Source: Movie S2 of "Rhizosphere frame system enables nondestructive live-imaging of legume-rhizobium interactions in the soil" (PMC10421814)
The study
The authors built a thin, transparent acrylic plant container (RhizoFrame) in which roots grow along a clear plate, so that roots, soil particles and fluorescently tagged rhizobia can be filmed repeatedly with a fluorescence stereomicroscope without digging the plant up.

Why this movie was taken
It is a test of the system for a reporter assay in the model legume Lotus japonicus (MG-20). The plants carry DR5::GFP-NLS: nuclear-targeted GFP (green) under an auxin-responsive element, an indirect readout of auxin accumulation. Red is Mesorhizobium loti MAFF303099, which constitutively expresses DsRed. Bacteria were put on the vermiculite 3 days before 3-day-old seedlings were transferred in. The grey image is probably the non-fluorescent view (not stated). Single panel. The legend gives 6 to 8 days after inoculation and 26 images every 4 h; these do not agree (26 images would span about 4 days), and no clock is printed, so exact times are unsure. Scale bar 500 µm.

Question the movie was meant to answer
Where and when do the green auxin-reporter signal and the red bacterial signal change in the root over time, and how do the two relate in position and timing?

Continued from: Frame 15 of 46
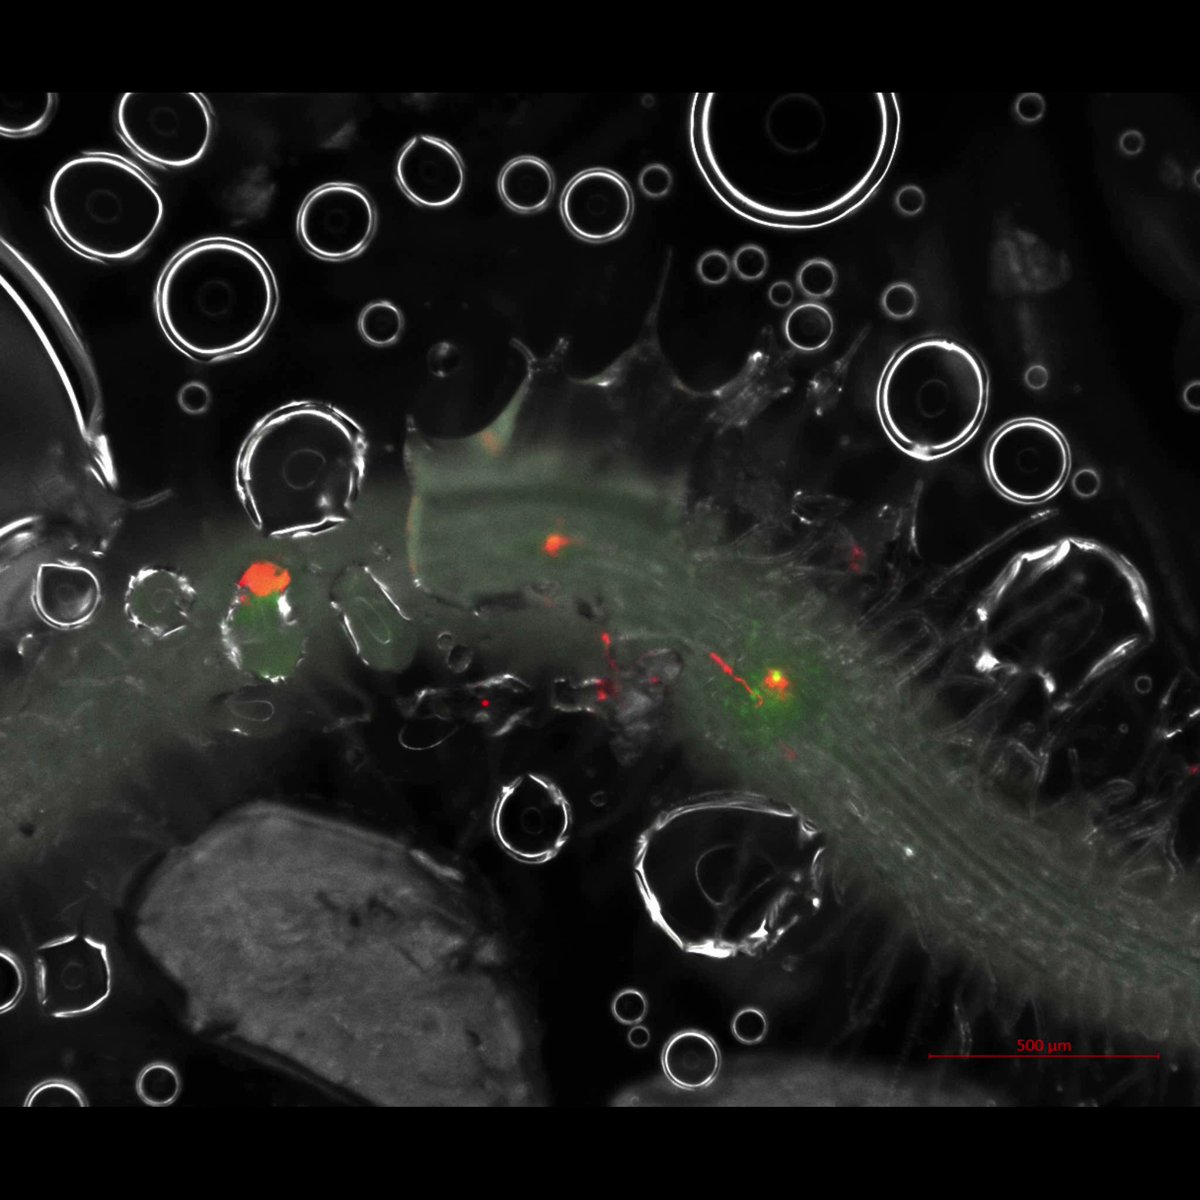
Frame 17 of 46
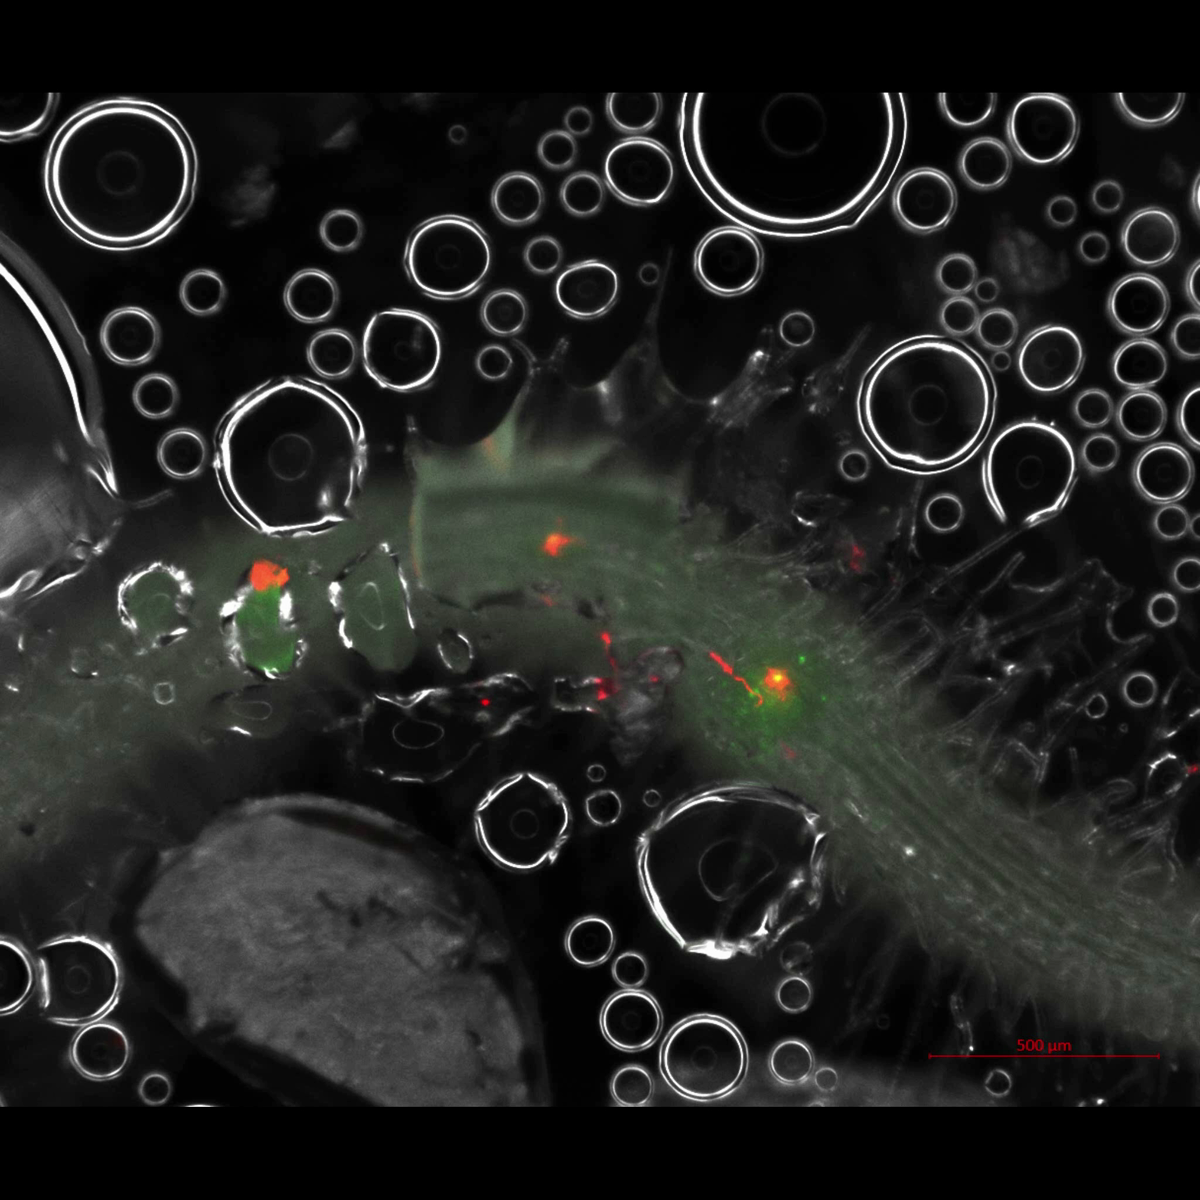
The bacteria at the main site are expanding fast beside cells whose auxin response is also rising. In this one interval the DsRed cluster gains about 60% in area and reaches about 63 µm across, so this is growth rather than consolidation. The GFP spot at its centre keeps its position but is now mostly overlaid by DsRed, as a fixed nucleus within a growing colony would be. The infection thread has not lengthened.

Around the cluster, the diffuse DR5 signal has brightened by about a quarter and reaches farther on the flank away from the dense hairs, while the background along the root is unchanged. The surface over the patch is still expanding, though more slowly. One small, sharp GFP spot without DsRed has appeared about 70 µm from the cluster, on the root-hair side. It could be a newly responding nucleus, but earlier flank spots vanished, so it needs to persist before it counts as recruitment.

At the third cluster, the DsRed mass looks smaller again while GFP-channel signal beside it has brightened without turning red. Droplets on either side, lacking DsRed, now glow more as well, which favours root fluorescence gathered by water. The second site is slightly larger and gains no DR5 patch.

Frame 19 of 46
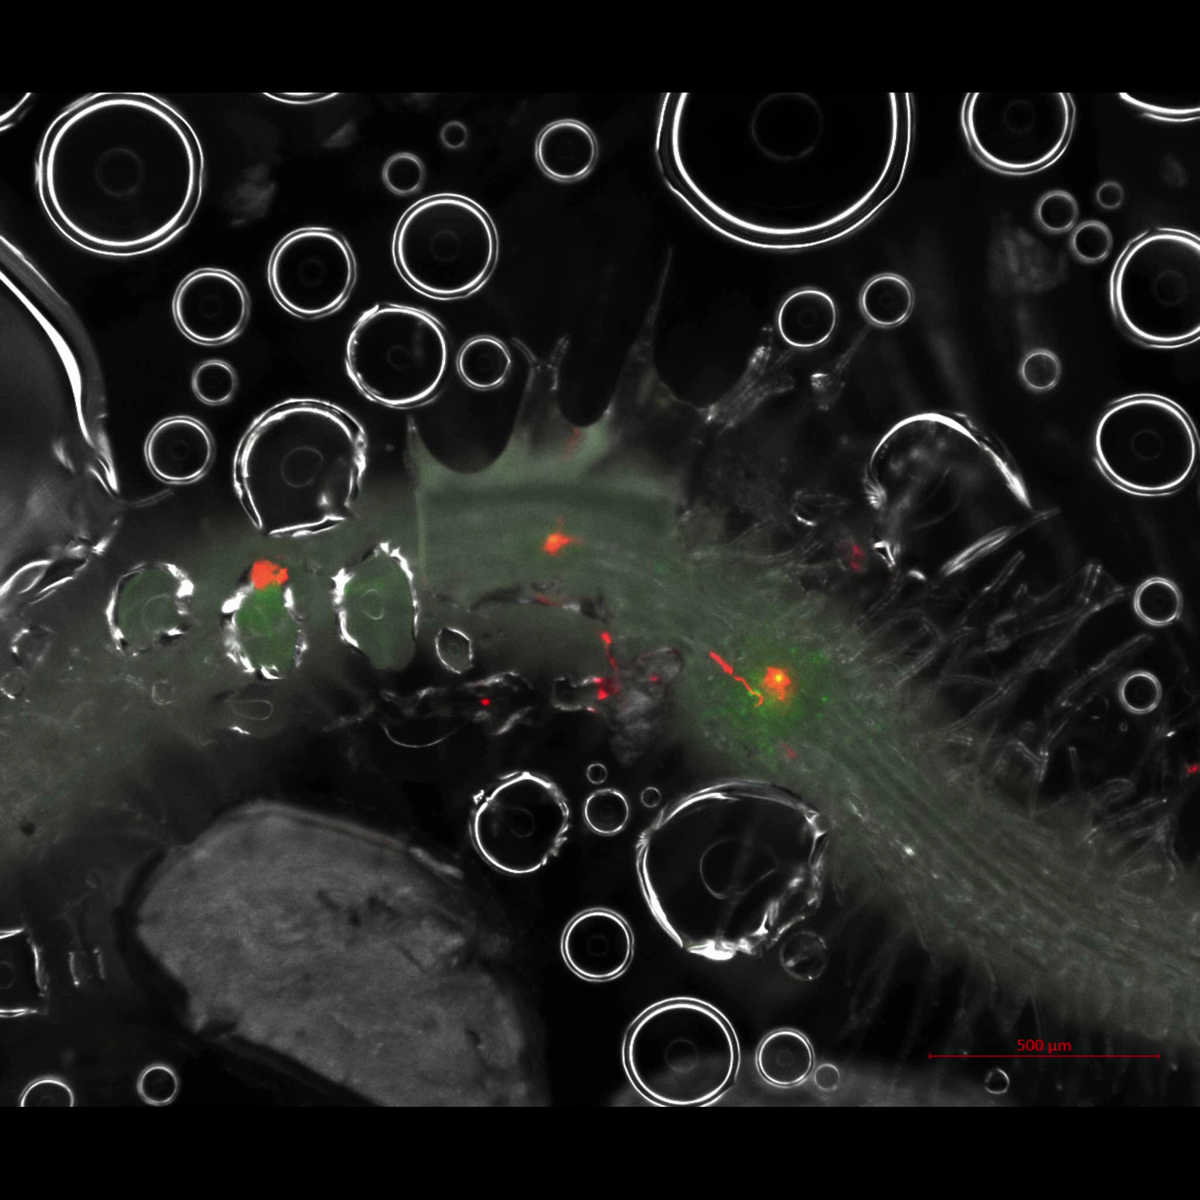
Host cells around the infection hold the stronger auxin response reached last time while the bacteria go on multiplying in place. The diffuse DR5 patch is as bright as before and now contains more small GFP spots without DsRed, including several faint ones on the root-hair side where the single sharp spot had been. These could be nuclei of newly responding cells, or the same cells in slightly different focus. The sharp spot did not persist, so it does not count as recruitment on its own.

The infection thread has not lengthened. The bacterial cluster beside it has gained about 20% in area, to about 70 µm across, around its fixed, DsRed-overlaid GFP spot, so growth here is local. The responding zone still extends well ahead of the visible bacteria, as a host response spreading between cells would. Expansion of the root surface over the site is slowing, at about 12% in area since the start, so most of the tissue movement seen so far came before most of the bacteria.

The droplet beside the third cluster has dimmed in the GFP channel without turning red, as expected of light gathered by water. The second site still has bacteria but no DR5 patch.

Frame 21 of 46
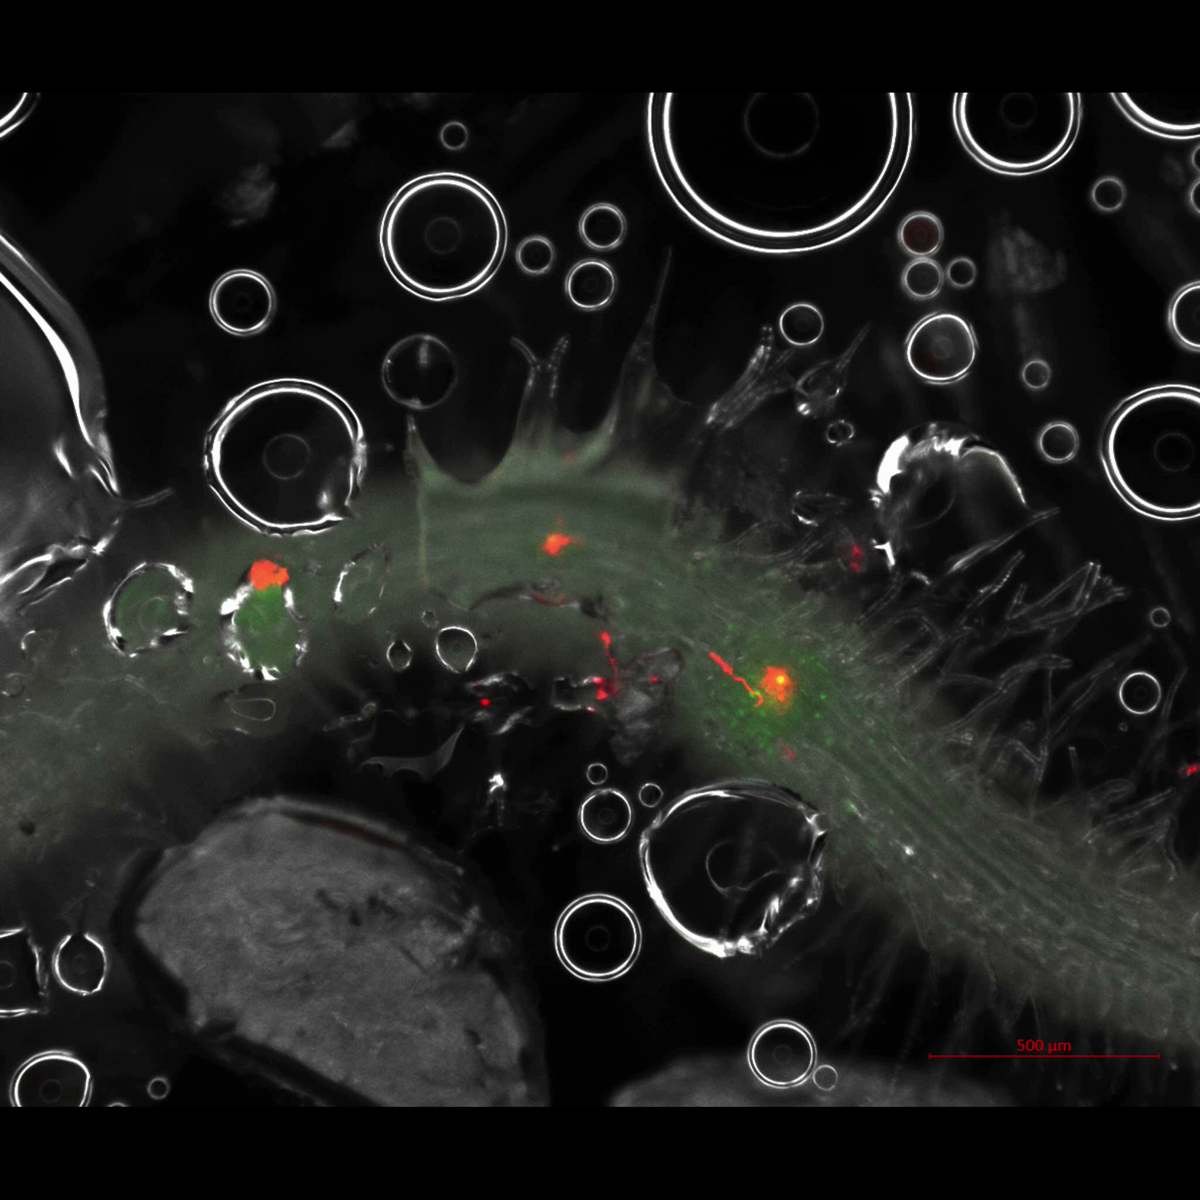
Host cells around the infection keep up their auxin response while the bacteria grow into the responding zone. The DR5 patch resolves into many small GFP spots without DsRed, sized and scattered like nuclei, around the infection thread's end and the cluster, with a few weaker ones farther along the root. Their number near the cluster and the brightness of the halo are about the same as last time, so this is better seen than newly spread; the wider patch built up over the previous intervals.

The thread has not lengthened, but the DsRed cluster has clearly grown, by about a quarter in area to about 80 µm across, mainly toward the thread's hooked end and the flank away from the dense hairs. The response still extends well beyond the visible bacteria, which fits a signal passing between host cells, as in early nodule formation in other work. The surface expansion over this patch is levelling off at about 13% in area. It stays confined to this site, so a small swelling is probably present, although cell division cannot be seen.

Outside the root, one droplet lost its GFP-channel glow as it shrank, which supports root light gathered by water. The second bacterial site still lacks a DR5 patch.

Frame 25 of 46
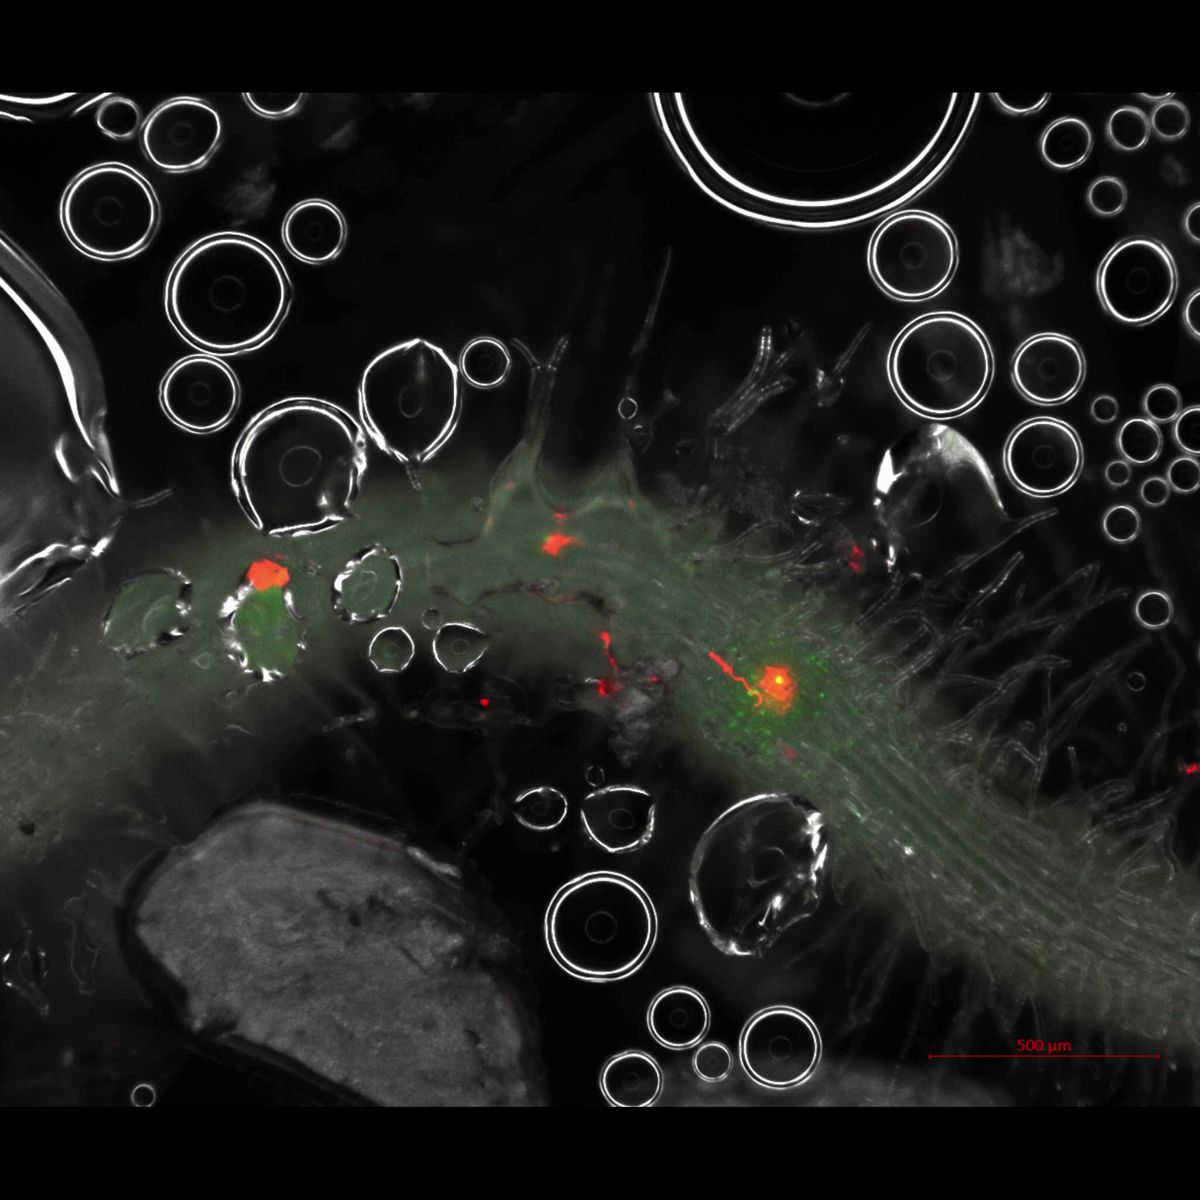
The bacteria continue to multiply while the host's auxin response is sustained. The DsRed cluster has gained more than a third in area and is now about 95 µm across, advancing toward the infection thread's hook, while the thread keeps its length. The GFP-bearing point within it stays at the same place and strength, although the cluster has grown well past it, which again suits a single host nucleus better than newly made DsRed. The bacteria may be filling a microcolony or branching threads; which cannot be told without depth.

The many small DR5 spots still surround the thread's end and the cluster, so they were not a momentary focus effect and are probably nuclei of responding cells. A few more appear farther out, partly because the image is sharper. One sharp GFP spot beyond the patch, on the root-hair side, appeared and vanished within the interval, too brief to count as recruitment. The surface over the site has almost stopped expanding.

At the second site, bacteria hold at about 50 µm across. The small DsRed patch beside them lies where a faint arm of bacteria has been visible since the start, so the moving water film has probably enlarged it rather than brought in new infection. Still no DR5 patch forms there.

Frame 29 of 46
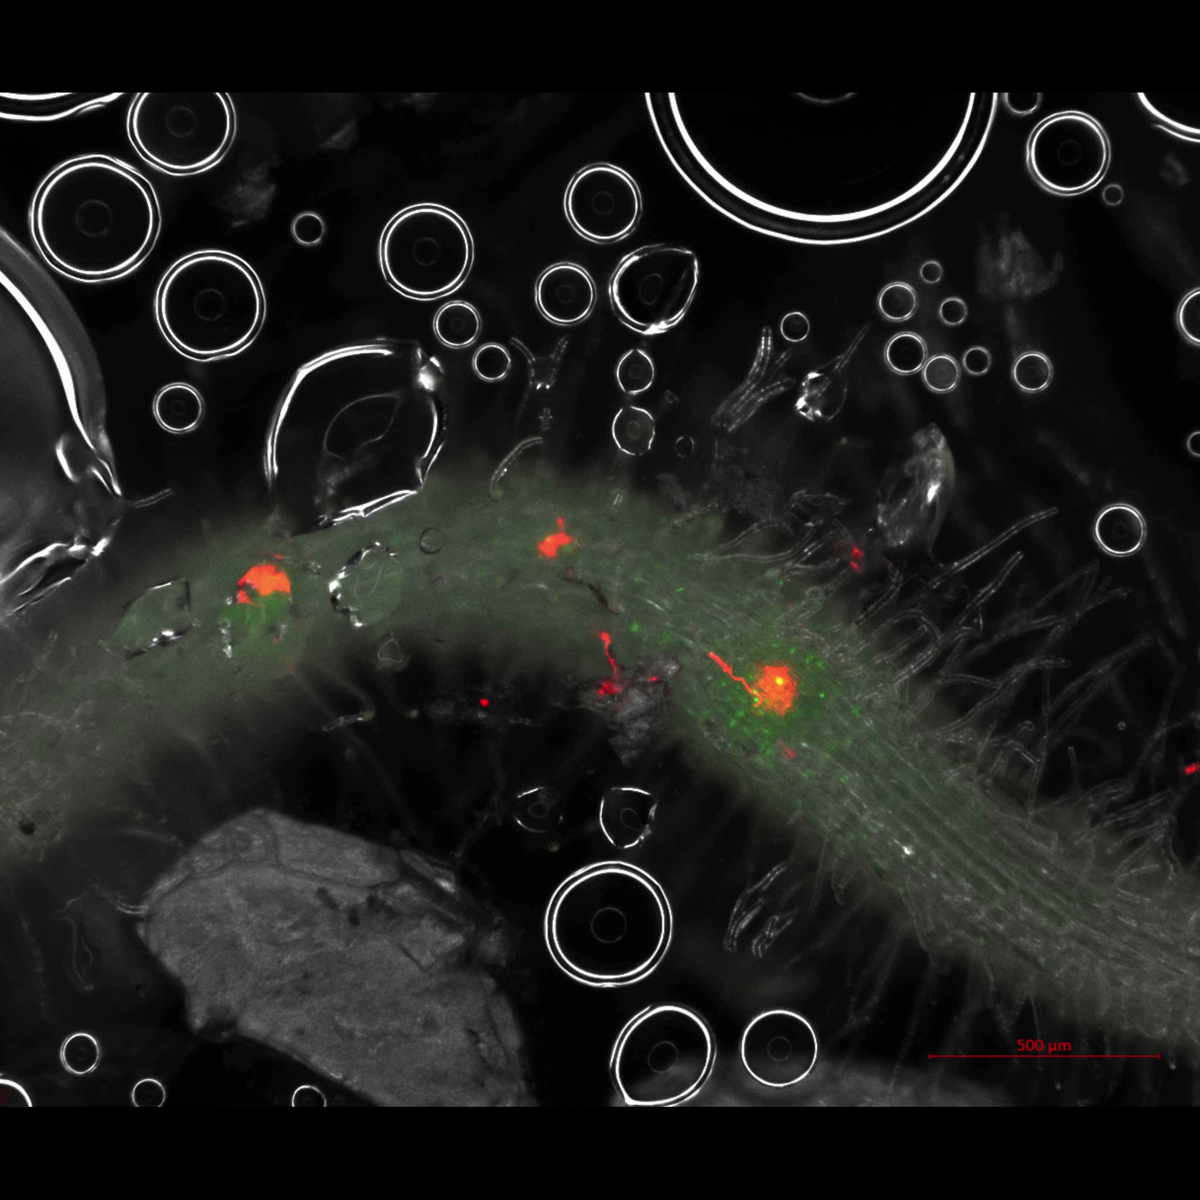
Bacteria at the main site are still multiplying where they already are, but more slowly. The DsRed cluster gained about 16% in area, to about 100 µm across, mainly toward the infection thread, so the gap to the thread's hooked end has nearly closed while the thread keeps its length. The GFP-bearing point inside is unchanged in place and strength, so it is not simply maturing to DsRed.

DR5-positive cells surround this cluster as many small GFP spots, and the halo is at its brightest so far, over one and a half times its starting level. The spots are somewhat more scattered along the root, helped by a sharper image. A few also appear about 300 µm away, near the line of bacteria from the vermiculite. They may be cells newly responding to those bacteria, but the water film there has just cleared and could have uncovered them, so they need to persist.

The second site, now free of the film, measures about 60 µm across with a short side arm, so its bacteria have truly grown severalfold since the start; it still lacks a DR5 patch. Around the third cluster, the GFP-channel glow shrinks along with its droplet, as expected of light gathered by water.

